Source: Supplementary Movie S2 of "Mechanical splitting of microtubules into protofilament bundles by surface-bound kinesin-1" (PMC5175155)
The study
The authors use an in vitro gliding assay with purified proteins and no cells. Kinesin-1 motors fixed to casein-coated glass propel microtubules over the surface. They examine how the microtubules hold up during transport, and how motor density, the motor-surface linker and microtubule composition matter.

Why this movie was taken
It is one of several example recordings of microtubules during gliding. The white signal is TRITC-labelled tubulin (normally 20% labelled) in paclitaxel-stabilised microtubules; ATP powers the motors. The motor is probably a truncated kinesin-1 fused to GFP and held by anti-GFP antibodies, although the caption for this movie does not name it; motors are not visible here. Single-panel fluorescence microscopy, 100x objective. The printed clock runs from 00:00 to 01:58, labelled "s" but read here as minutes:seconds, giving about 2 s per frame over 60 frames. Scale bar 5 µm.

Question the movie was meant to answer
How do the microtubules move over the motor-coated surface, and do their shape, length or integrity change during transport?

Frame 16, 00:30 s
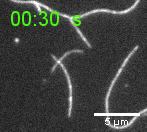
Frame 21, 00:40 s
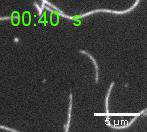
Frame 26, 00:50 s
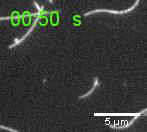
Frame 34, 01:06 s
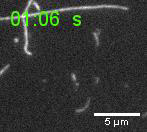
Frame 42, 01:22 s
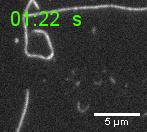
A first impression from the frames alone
A snagged leading tip appears to split lengthwise while motors keep driving the rear. Seen: the tip nearly stalls at 00:42-00:44 while the rear advances. A fork or loop forms, two strands lie side by side at 00:46, and a ragged remnant stays behind once the tail clears. The earlier notes found traceable length down by nearly a third with total signal within about 10%, so the lattice was rearranged rather than depolymerised. Inference: compression against a pinned tip peels protofilament bundles apart, which differs from shrinkage from the ends or a clean transverse break. The optics cannot count protofilaments, and a transient fold followed by a break is a real alternative.

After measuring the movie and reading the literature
Gliding microtubule tip splits; paper already shows it
The front of one motor-driven microtubule forks into two fainter curled strands and leaves a scrap behind while the intact rod slides on, an event the authors themselves printed as Supplementary Figure S2D.

The cause proposed by the first reader, compression against a pinned tip, cannot be tested in this movie: motors and obstacles are invisible. What can be tested is whether the tip splits, and it very probably does.

One microtubule, about 4.5 µm long, reaches a fixed spot and its front opens. In frames 22-23 two faint prongs curl to opposite sides of the shaft. The tip slows while the tail keeps its pace. Within about four seconds a new leading end is past the spot, and a dim curled scrap with about 13% of the original signal stays.

A fold should show full brightness in the folded arm. The best fit gives prongs at 44% of the shaft and prefers a fork over a fold; synthetic images confirm that the fit can recognise a full-brightness fold. Restarting the fit weakens the number: the left prong ranges over 40-75% and the right over 20-83%, and a full-brightness right prong fits almost as well as a free one. The left prong stays below parental brightness in 8 of 8 restarts. The prongs hold about twice the remnant's signal, so not all of the split material stayed, or the fit overstates it. Bleaching could not be corrected.

The bright patch at 00:46 is not two halves of the body. It exceeds parental brightness, length recovers in frame 27 and the departing rod has full brightness. Only a short front stretch split.

Clear forks occur in 3 of 4 candidate events examined: this one, a second microtubule in the same movie and one in S3. S4 is ambiguous, and S1 crops showed none clearly. Tips that did not fork were not counted. The contrast with full-length kinesin comes from the paper's own counts and stills.

On cause, the slowed tip fits compression, but equally the authors' model of motors gripping both parts of a frayed end. No buckle is visible.

None of this is new. Lengthwise splitting is the paper's title result. Figure S2D prints this very event, matching frames 20-29, with a cross at the split point, and S2E matches the second event. The text reports daughters at 50±14% of parent brightness over seven events. Obstacle-and-push, which I did not find there, was proposed from high-speed AFM in 2017 (PMC5522458). The observation is real, its lengthwise reading is well supported mainly with the paper's help, and its cause is open.

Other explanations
1. Fold then transverse break (about 7%). For: temporary shortening with near-conserved signal; right prong brightness is unconstrained. Against: two prongs, fork preferred, left prong below parental brightness in 8 of 8 restarts, dim remnant.
2. Pinned-tip compression as trigger of a real split (about 25%). For: tip slows while tail moves; PMC5522458 proposes it. Against: no visible buckle, new end passes within about 4 s. No decisive test available.
3. Pre-existing frayed tail opening, not a fresh split (about 10%, overlaps the authors' precursor). Tip looks single up to frame 21, below optical resolution.
4. End depolymerisation as the cause of shortening (under 2%): length returns in frame 27 and signal holds to frame 26. Later loss to 76% by frame 33 may include bleaching, breakage or depolymerisation, not separated.
5. Artefact (under 2%): no duplicated frames (minimum frame difference 9.88); bright reference spot stays at x 16, y 39-40.

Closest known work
Nearest: PMC5175155 (opened, the source): same event and same lengthwise reading (Fig. S2D); differs only in cause, motor unzipping of a frayed end.
PMC5522458 (opened, passages): HS-AFM of gliding microtubules splitting at tapered leading ends after a pause; proposes that protofilaments hitting dead kinesins or obstacles bend, are pushed by the lagging part and break off. Same compression idea; differs in using lipid bilayer, higher resolution and single protofilaments.
PMC13159159 (opened, passages): kinesin-driven buckling damages and breaks microtubules; not lengthwise tip splitting.
PMC7611741 (opening only): motors remove dimers from the lattice.
Left as new: nothing observed; only the untested cause in this particular assay.

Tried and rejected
Single-fold and all-equal-brightness models fit worse. Precise 44% prong brightness withdrawn as a firm number after restarts. Whole-body lengthwise split at 00:46 rejected: the rod later has parental brightness. Bleaching control failed: neighbouring segments cross clock text or filament ends, and the reference spot falls 2,966 to 2,077 over frames 22-34 but has filaments crossing nearby, while the remnant is flat; so bleaching is uncorrected. Frame 33 fit included the scale bar and is discarded. Signal of the second event (box sums with overlay text and other filaments) is not used. The break-up of this microtubule at frames 30-33 lies off this site.

